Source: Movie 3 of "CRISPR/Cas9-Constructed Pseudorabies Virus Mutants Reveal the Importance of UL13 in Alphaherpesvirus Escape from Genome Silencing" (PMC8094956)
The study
The authors build fluorescent mutants of pseudorabies virus, an alphaherpesvirus of swine, with CRISPR/Cas9. They ask what tegument proteins (the layer between capsid and envelope) do when virus enters neurons through their axons and the viral genome is silenced or expressed.

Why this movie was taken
Rat embryonic superior cervical ganglion neurons were grown in three-compartment chambers that separate axons from cell bodies. Virus PRV 180 mTurq-VP16 was added to the axon compartment, and live axons were filmed by widefield epifluorescence with a 60x objective; imaging began from 30 min after inoculation. Red is mRFP1 fused to capsid protein VP26, so red puncta are capsids. Cyan (bluish here) is mTurquoise fused to tegument protein VP16. One panel, both channels merged. Dual-colour movies were taken at about 1 frame per second with 300 ms exposure. No clock or scale bar is printed, and the side on which the cell bodies lie is not marked.

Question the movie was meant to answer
How do capsids behave in axons after entry, and where is VP16 relative to moving and stationary capsids?

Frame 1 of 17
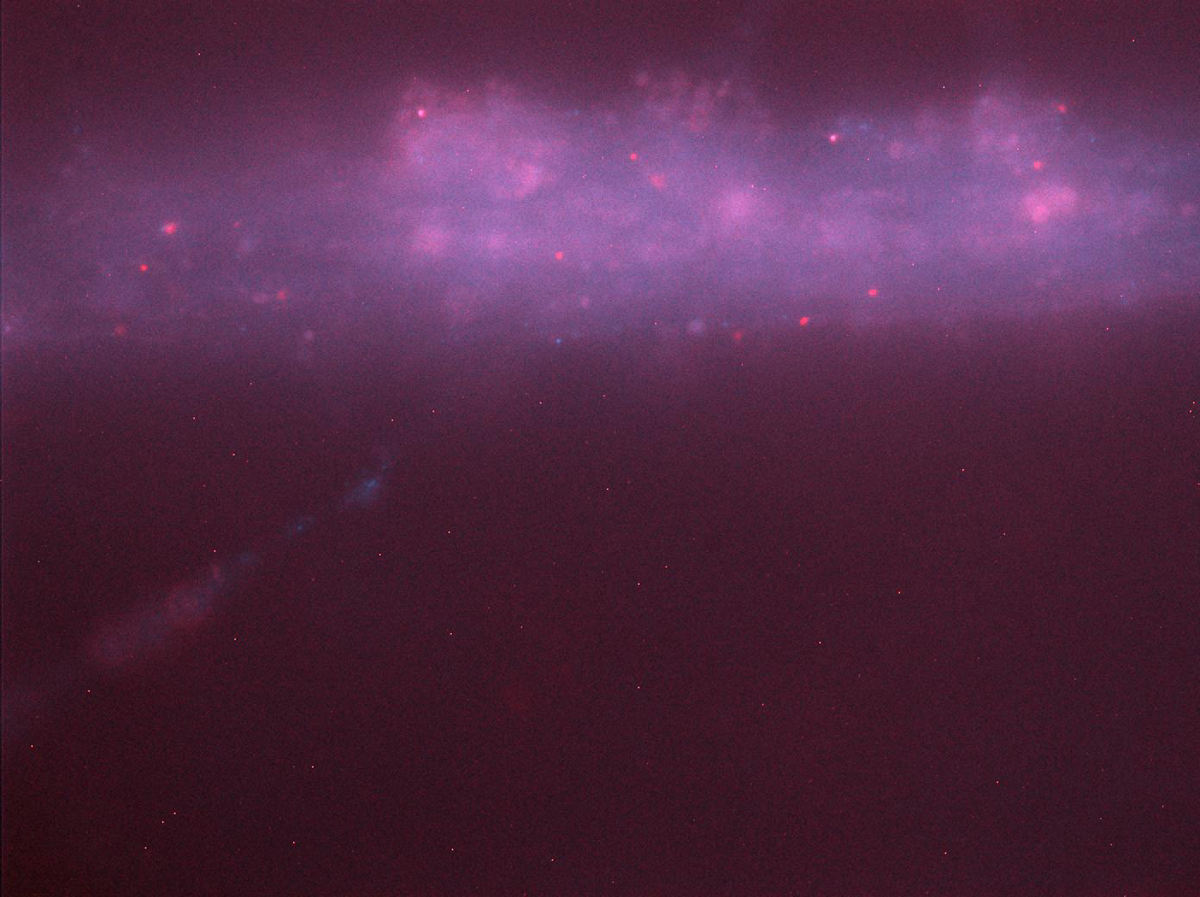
A thick bundle of sympathetic axons crosses the field, with a thinner, beaded process branching off beside it. Pseudorabies virus has been added to these axons, far from their cell bodies. In alphaherpesviruses generally, the envelope fuses with the axon membrane, much of the outer tegument comes off, and the capsid, still carrying inner tegument proteins, recruits dynein and rides microtubules to the nucleus. VP16 is an outer tegument protein that, in the nucleus, helps activate immediate-early viral genes, so whether it travels with the capsid or separately bears on whether the genome is expressed or silenced. The movie probes this by following VP26-labelled capsids and VP16 together.

At least 30 min after inoculation, about a dozen distinct capsid puncta are spread along the bundle. Most show no obvious VP16, as expected if they have entered and shed it, although diffuse bundle fluorescence could hide a weak signal. Two paler puncta near the upper edge appear to carry both proteins, probably as intact virions on the surface or in endosomes. A third capsid, at the dimmer far end of the bundle, has a weaker VP16 signal lying slightly to one side. A small VP16 spot without a capsid at the lower edge could be released tegument or a capsid-free particle. One frame cannot show which capsids are moving, or which way the cell bodies lie.

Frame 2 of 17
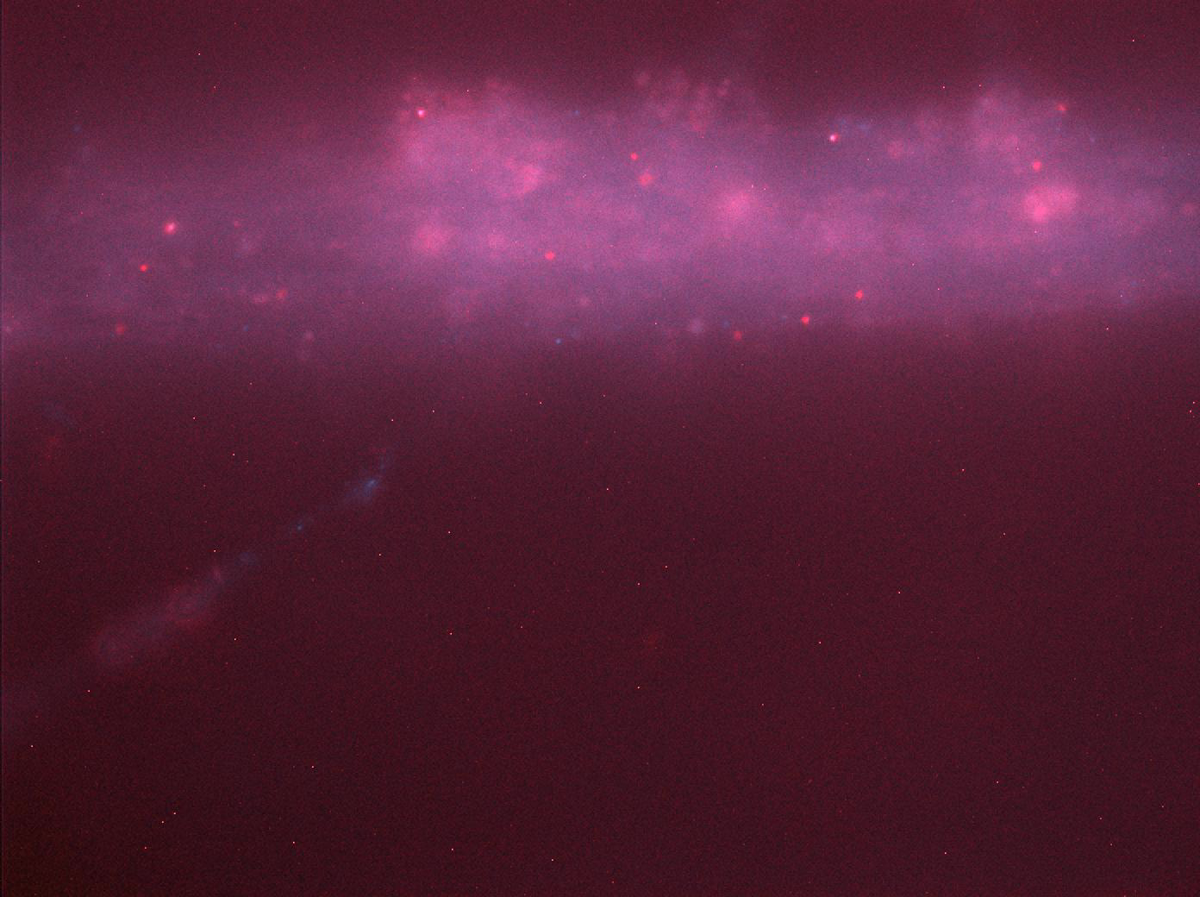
A few capsids are now being carried along the bundle while most stay put, so transport is active in these axons. Three capsids, one near the lower edge and two in the middle (one blurred, so probably deeper), step a short way along the axons, all in the same direction. Neighbouring capsids hold their positions, which rules out drift of the whole bundle. The shared direction fits dynein hauling capsids along microtubules toward the cell bodies, although that end is unmarked and one step each cannot establish sustained transport.

None of the three moving capsids shows a clear VP16 signal, as expected if outer tegument is left behind at entry. By contrast, the two upper-edge puncta that carry both proteins have not moved, and neither has the capsid-free VP16 spot. The third VP16-bearing capsid, at the far end, also holds its place, but its VP16 now lies over the capsid instead of beside it, perhaps because the particle jiggles or turns. The stationary capsids without obvious VP16 could be paused or not yet bound to motors. The diffuse VP16-channel haze weakens off the axons too, so it says nothing about VP16 loss.

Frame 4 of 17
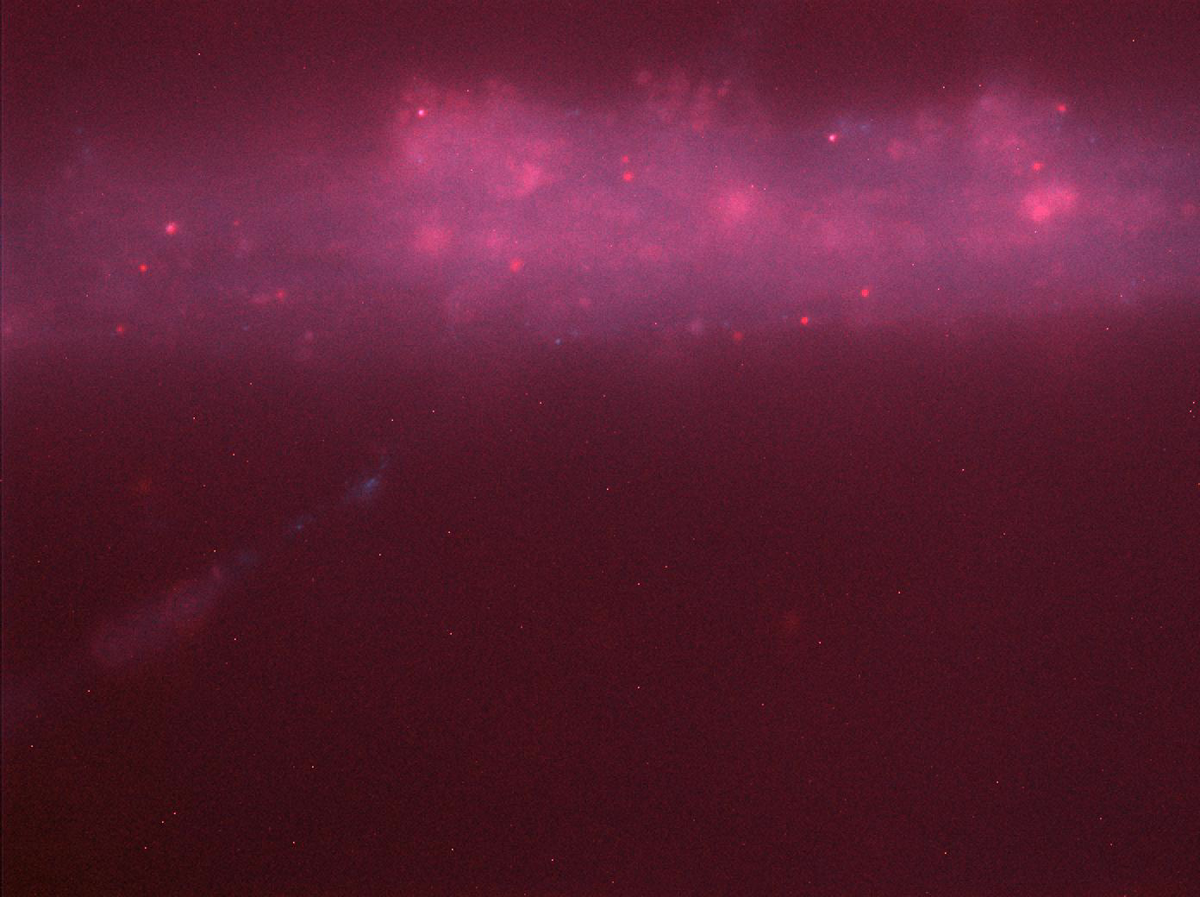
Dynein probably keeps pulling one mid-bundle capsid along its microtubules. This capsid covers about the same distance in each of the two intervals, in the direction seen earlier, so one step has become a sustained run. A neighbouring, larger capsid advances and then slows, while the smaller capsid beside it creeps the same way. Pauses and changes of pace are typical of cargo whose motors engage and detach, or of obstacles in a crowded axon.

Near the lower edge, a capsid shifts about half of its previous step the opposite way and then nearly stops. The single direction seen earlier therefore does not hold for every capsid; in other studies, herpes simplex and pseudorabies particles move both ways with occasional rapid reversals, and single herpes simplex capsids can bind dynein and kinesin together [PMC2900298].

The running capsid and its two neighbours still show no clear VP16, consistent with their having left it behind. The VP16-bearing capsid at the far end shifts slightly toward the opposite end and returns, with VP16 staying close to it, as a loosely held particle would. The two upper-edge dual-labelled puncta and the capsid-free lower-edge VP16 spot remain fixed, as do most other capsids. The VP16-channel haze fades both on and off the axons, more likely from bleaching or imaging than protein loss.

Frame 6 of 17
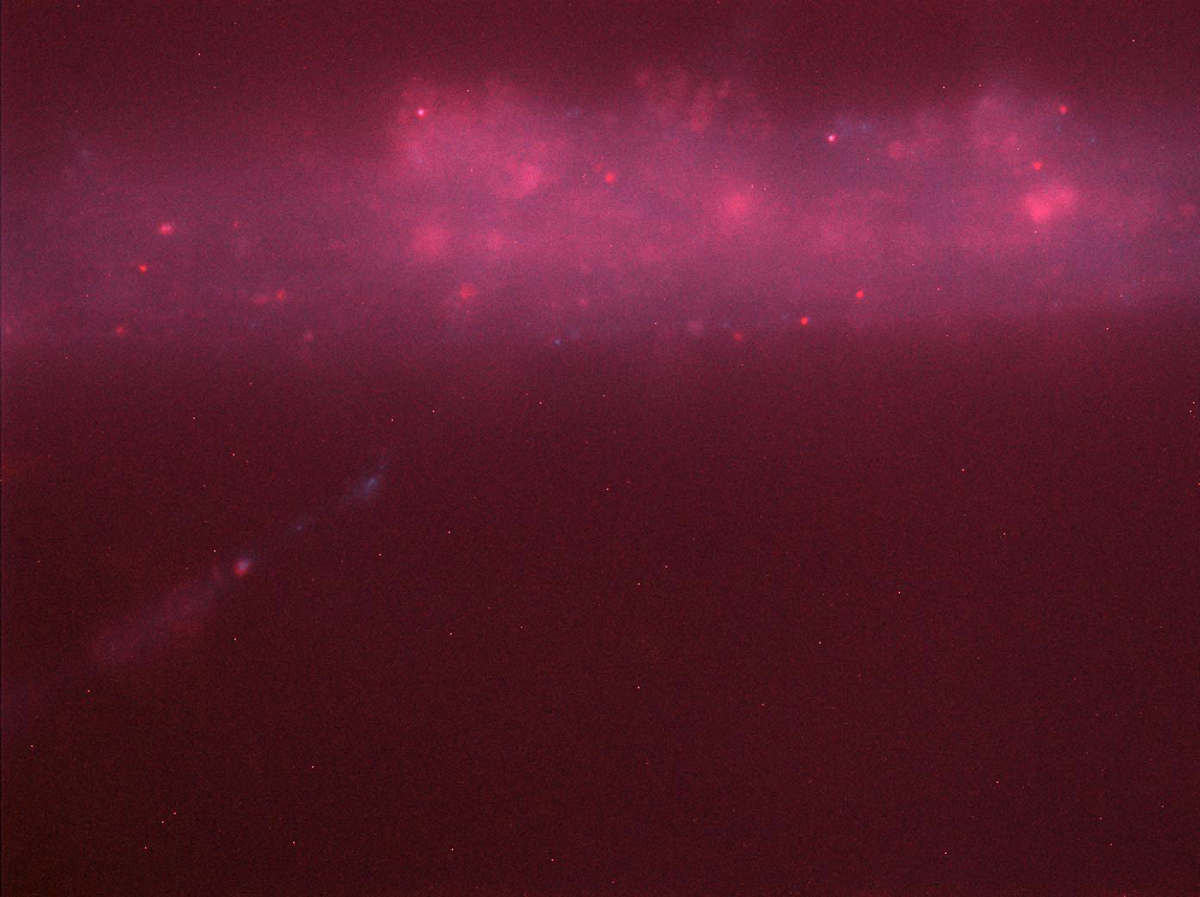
The blurred runner is now making its fastest run, still in the earlier direction and slanting sideways as if following an oblique axon. It covers more than one and a half times its previous step at first, then a little less. The larger mid-bundle capsid that had slowed resumes steadily. Its small companion jumps ahead the same way and blurs at once, so its axon has probably carried it out of focus. None of these three shows clear VP16, but the far-end capsid that creeps with them does, so some moving particles keep VP16 close. Both dual-labelled puncta at the upper edge remain fixed.

A particle carrying both capsid and VP16 has also appeared on the thin side process, its VP26 rising from nothing between one frame and the next. It is probably an extracellular virion still wearing its tegument, drifting in from leftover inoculum. Defocused VP26 spots wander between the axons, and one was nearing this site beforehand, though I cannot prove it is the same particle. A weak VP16 bead already lay in this stretch of the process and brightened one frame earlier, so a particle coming into focus within the process is the alternative. One frame cannot show binding or entry.

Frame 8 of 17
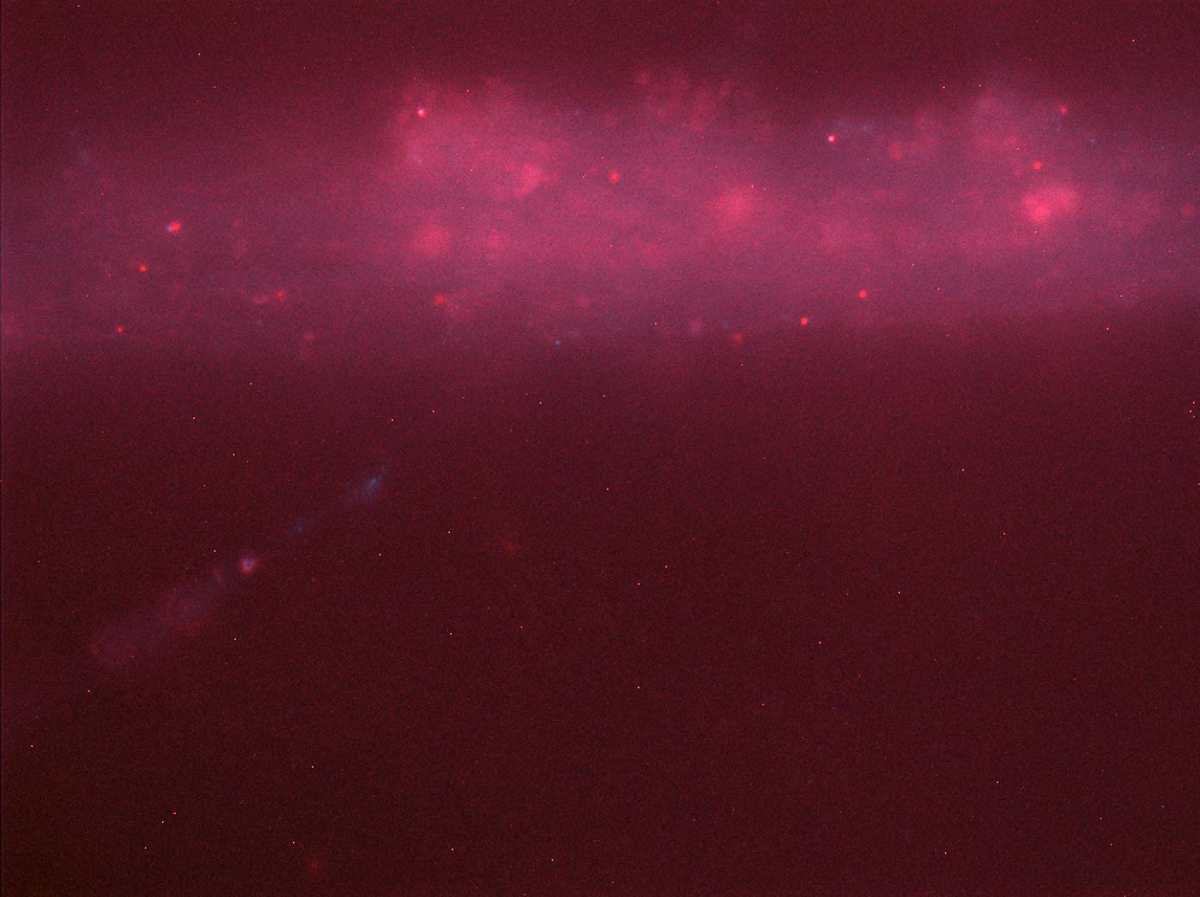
Capsids now move both ways along the bundle, though only one of them runs. The blurred runner in the lower half covers about twice as much ground in the second step as in the first, slanting toward the bundle's edge. Three others, one of them at the far end, creep a little in the opposite direction while close neighbours stay still, so the bundle is not sliding. Dynein or kinesin could drive the run, and the unmarked cell bodies prevent choosing; the small opposite creeps could be weak motor pulls or jostling.

The far-end creeper is the capsid with VP16. Its VP16 spot switches from its leading to its trailing side, which could mean jiggling between exposures or a virion tumbling in an endosome or on the surface. It moves back over ground it had just left, so this is not clearly transport.

The dual-labelled particle stays on the side process, edging slightly along it, whereas defocused VP26 spots outside come and go. It is therefore probably attached or inside; VP16 loss is not visible.

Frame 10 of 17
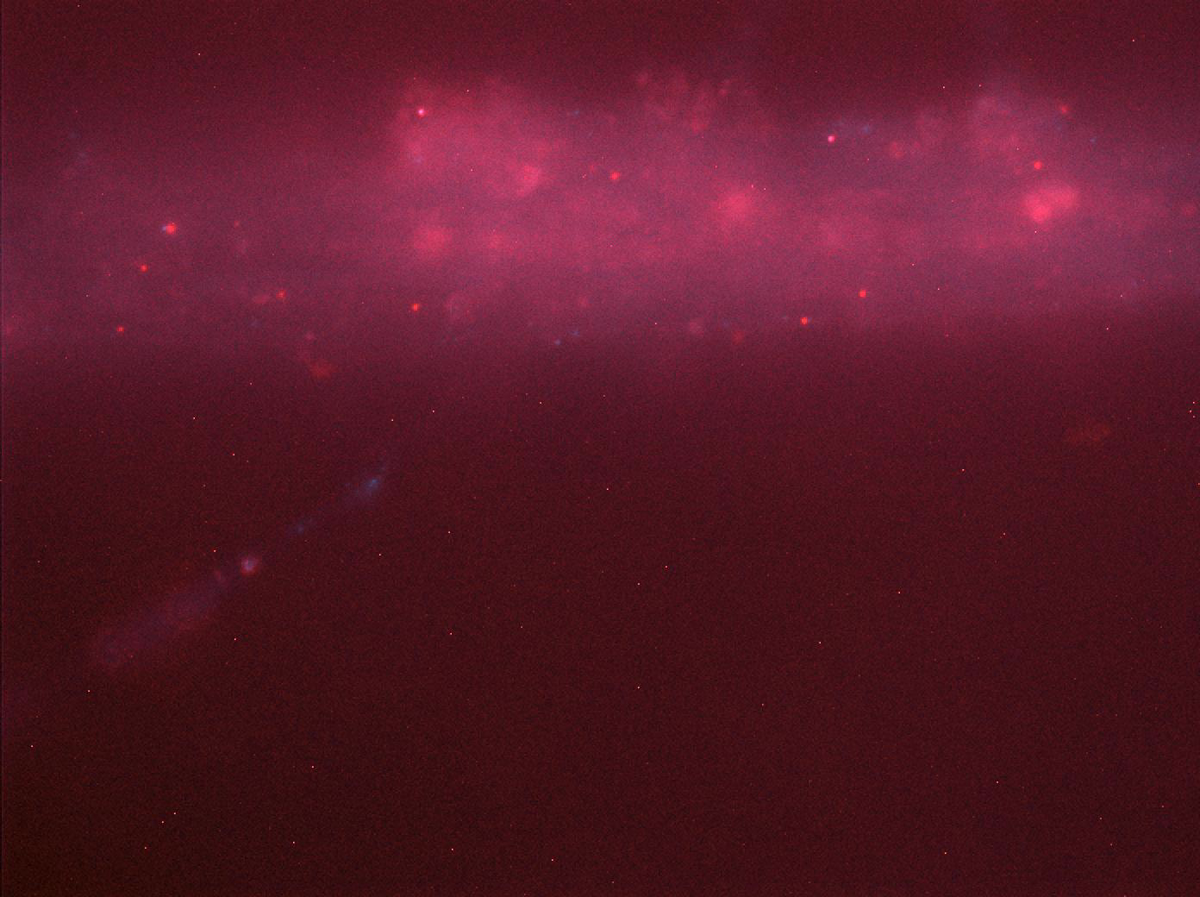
The runner in the bundle's lower half makes one more long step and then nearly stops, so its transport run has ended or paused. It also sharpens as it moves, suggesting that its axon carried it into the focal plane. Now in focus, it shows no discernible VP16, stronger evidence than its blurred image gave that outer tegument was left behind. Motor detachment, opposing motors or an obstacle could all explain the halt.

The capsid carrying the offset VP16 spot behaves differently: it shifts slightly one way, then back further, with VP16 staying on the same side while their spacing varies. It is still within the short stretch it has occupied from the start, which fits a tethered or confined particle better than a motor-driven run.

Nearly all other capsids hold still, and so does the dual-labelled particle on the side process, supporting attachment. A defocused VP26 spot now lies at the bundle's lower edge, probably drifting inoculum; contact is unproven.

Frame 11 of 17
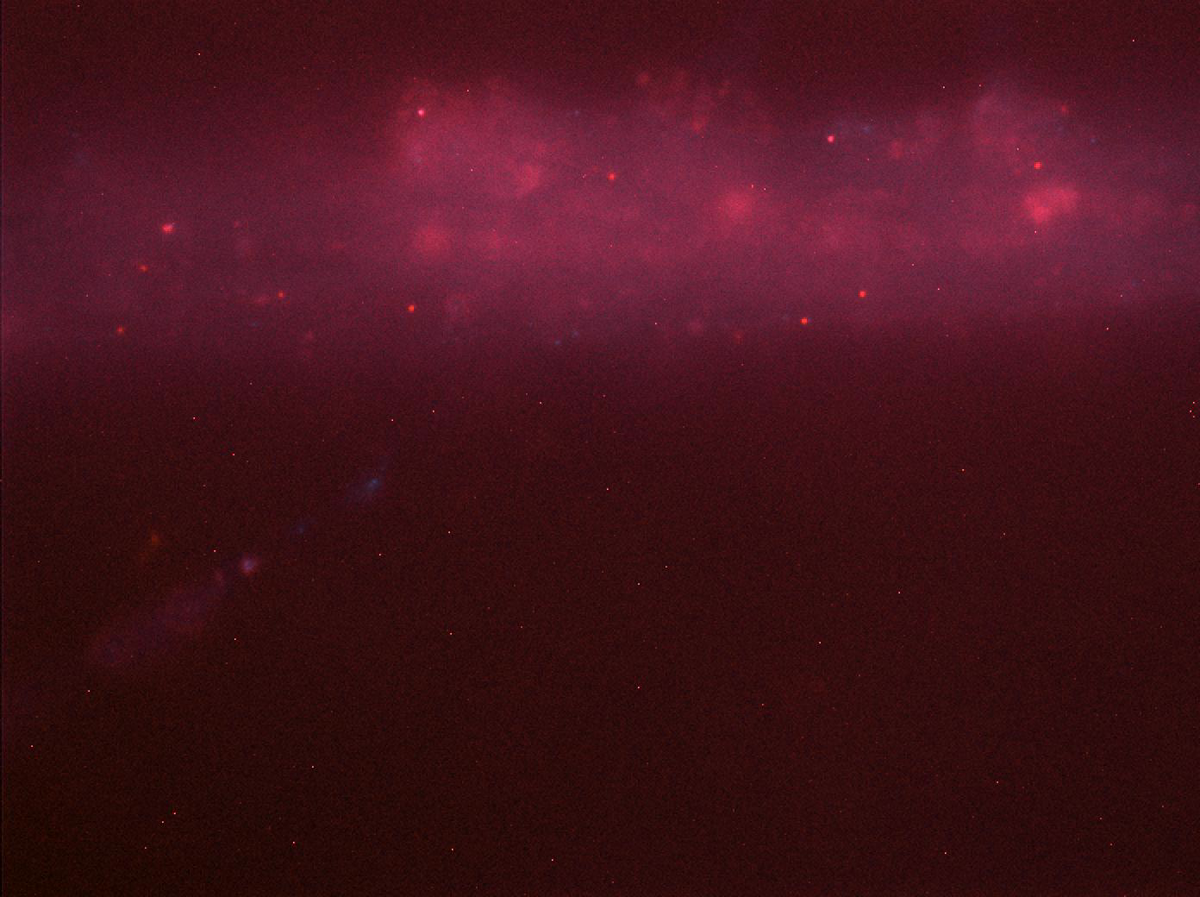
Transport is nearly quiet over this interval. Two capsids, one mid-bundle and the former runner near the lower edge, creep a very short way in the same direction, while close neighbours stay in place, so the bundle is not sliding. Neither shows discernible VP16. Weak motor engagement or jostling within the axon could explain such small steps; neither amounts to a run.

The capsid with the offset VP16 spot barely shifts, and its VP16 now overlaps it and can still be detected, so the two proteins remain together. Both channels dim abruptly across the whole field, off the axons as well as on them. An imaging change, rather than bleaching or tegument release, therefore explains why the upper-edge dual-labelled puncta look poorer in VP16.

The defocused VP26 spot at the lower edge has gone, favouring unbound, drifting inoculum over stable attachment. Another such spot appears beside the side process without demonstrable contact, whereas the dual-labelled particle on that process stays fixed, further supporting attachment or confinement.

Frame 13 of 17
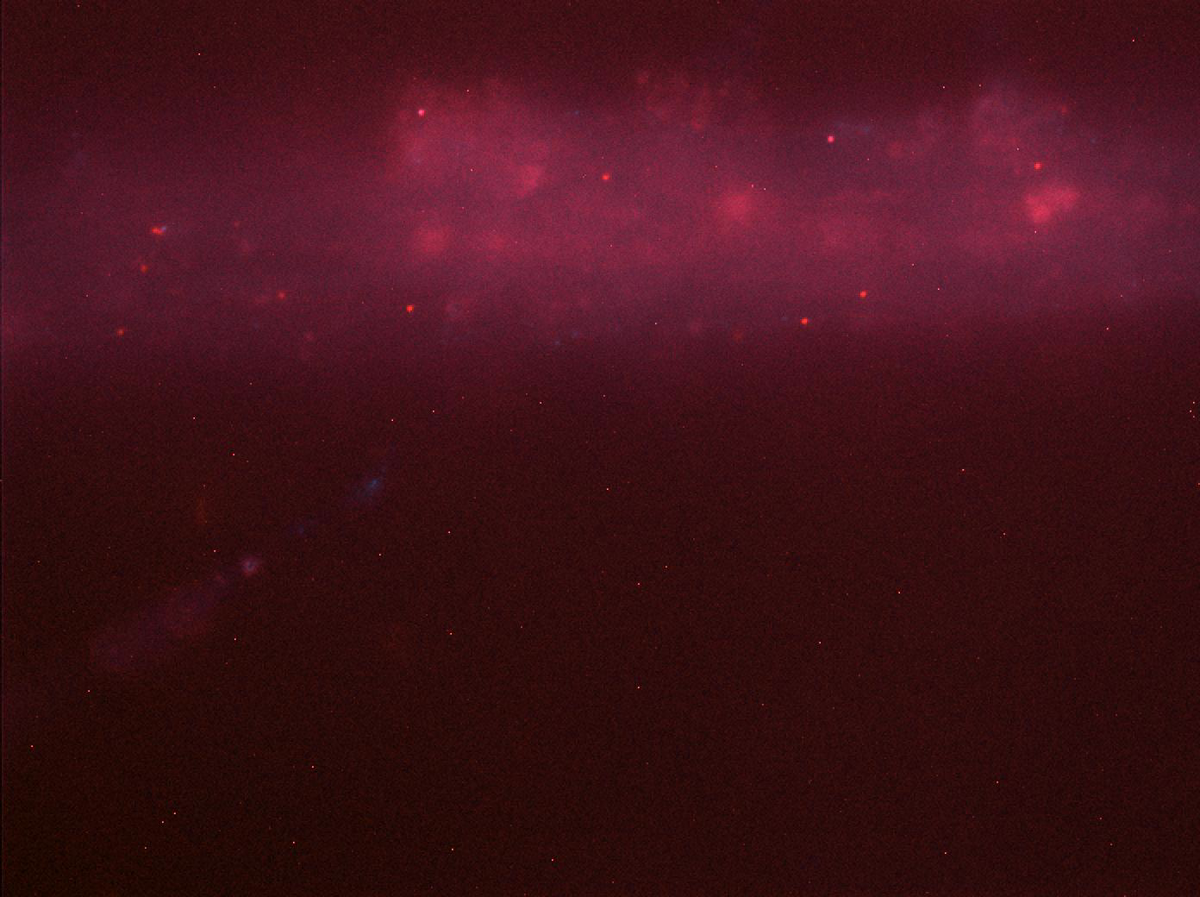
The capsid associated with the offset VP16 spot now leaves the short stretch it had occupied: it takes a clear step along the bundle, then returns about a quarter of the way. Opposing motors pulling on one cargo, or a loosely tethered virion or endosome, could do this.

VP16 lies within the capsid spot while that spot looks compact, then stands apart again, back toward where the particle came from, as the capsid signal elongates. The two proteins therefore moved together during the step. Movement during and between the two exposures probably produces the separation, though two adjacent particles could look similar.

Two capsids without discernible VP16, one mid-bundle and one near the lower edge, make smaller steps in the same initial direction, then stall. Their neighbours stay put, so the bundle is not sliding. The dual-labelled particles at the upper edge and on the side process also remain fixed, without demonstrable VP16 release.

